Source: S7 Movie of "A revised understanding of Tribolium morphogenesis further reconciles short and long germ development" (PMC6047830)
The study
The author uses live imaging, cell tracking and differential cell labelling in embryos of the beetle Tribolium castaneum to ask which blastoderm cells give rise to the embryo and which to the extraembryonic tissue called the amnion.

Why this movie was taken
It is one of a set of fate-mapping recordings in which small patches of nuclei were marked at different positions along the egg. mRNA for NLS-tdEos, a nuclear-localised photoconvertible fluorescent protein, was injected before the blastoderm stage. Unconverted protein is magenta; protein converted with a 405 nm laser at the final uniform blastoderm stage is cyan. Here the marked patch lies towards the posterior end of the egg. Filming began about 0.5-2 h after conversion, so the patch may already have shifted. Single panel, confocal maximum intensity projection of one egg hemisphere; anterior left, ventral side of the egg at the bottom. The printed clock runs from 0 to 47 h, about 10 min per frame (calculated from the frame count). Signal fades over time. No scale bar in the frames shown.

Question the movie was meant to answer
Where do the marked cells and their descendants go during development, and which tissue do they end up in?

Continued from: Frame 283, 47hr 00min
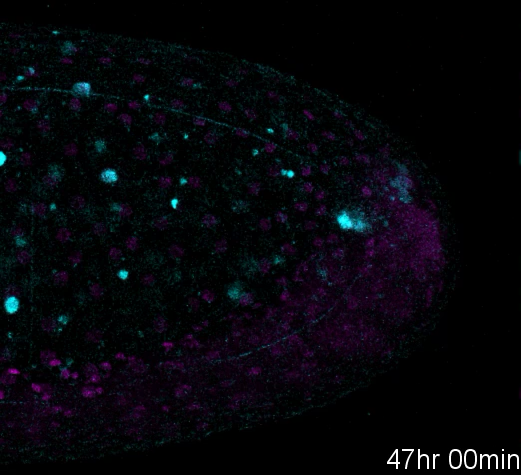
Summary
The *Tribolium* blastoderm separates into a covering serosa and a condensing germ rudiment, which then extends and shortens beneath it. During the first hour division spread from mid-egg and from the pole, sparing the large presumptive serosal nuclei. The posterior surface drew away from the shell, and the marked group, roughly doubled, left view at the pole by 2:00. The serosa covered this face by 2:50, probably by flow and flattening. Serosa and yolk rocked together (3:20-4:20). From about 5:10 the serosa converged on a subpolar focus, probably closing its opening, and it stopped moving by 7:20. By 10:30 the germband surfaced dorsally, carrying roughly thirty or more marked nuclei. It extended until about 20:00; from 15:20 to 17:10 some marked cells lined its edge and appeared to turn round it, while others spread superficially. It shortened from about 23:00, paused around 28:00-32:00, then withdrew, slowing, nearly to the pole by 47:00. A blurred converted patch moved with its end. The serosa remained intact, and dorsal closure was not reached.

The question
The movie answers the route fairly clearly and the final tissue only partly. The marked cells left at the posterior pole (by 2:00) and returned dorsally with the germ rudiment (10:30), so they are not serosa. They then formed a superficial layer over the germband (12:20-14:00). The front of that layer reached the germband's edge by 15:50, lined it as a row and dimmed beneath it by 17:10, which suggests that these cells joined the embryo. Companion recordings show cells crossing the same edge. Rounded, spaced, superficial nuclei that remained (20:00-26:00) favour an amnion contribution. A mixed fate is therefore my best reading, though not proven: projection, fading and time out of view prevent continuous tracking. The late patch at the retracting end (41:30-47:00) has no resolvable nuclei and could be either tissue.

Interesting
1. Yolk-associated nuclei surge anteriorly (5:40, 6:10), then posteriorly (7:10), largely independently of the serosa, after earlier rocking with it. Contractions of the yolk or its surface could drive this. I am confident of the relative motion, not of its cause. Faster imaging of yolk membrane, actin and myosin, then inhibiting contractility locally, would test it.

2. Crowded, small serosal nuclei persist near the focus long after it tightens, still visible at 26:00. The former closure site may stay mechanically distinct, relaxing as the patch spreads by 32:00. The persistence is clear; the tension is a guess. Membrane imaging and laser cuts there and elsewhere would compare cell area and recoil.

3. Round converted bodies become prominent late (38:00-47:00) and drift in different directions beneath the serosa. They could be converted yolk nuclei, debris from dying marked cells taken up by yolk or phagocytes, or yolk autofluorescence. I am unsure which. Unconverted and uninjected controls, with cell-death and membrane markers in optical sections, would separate these.

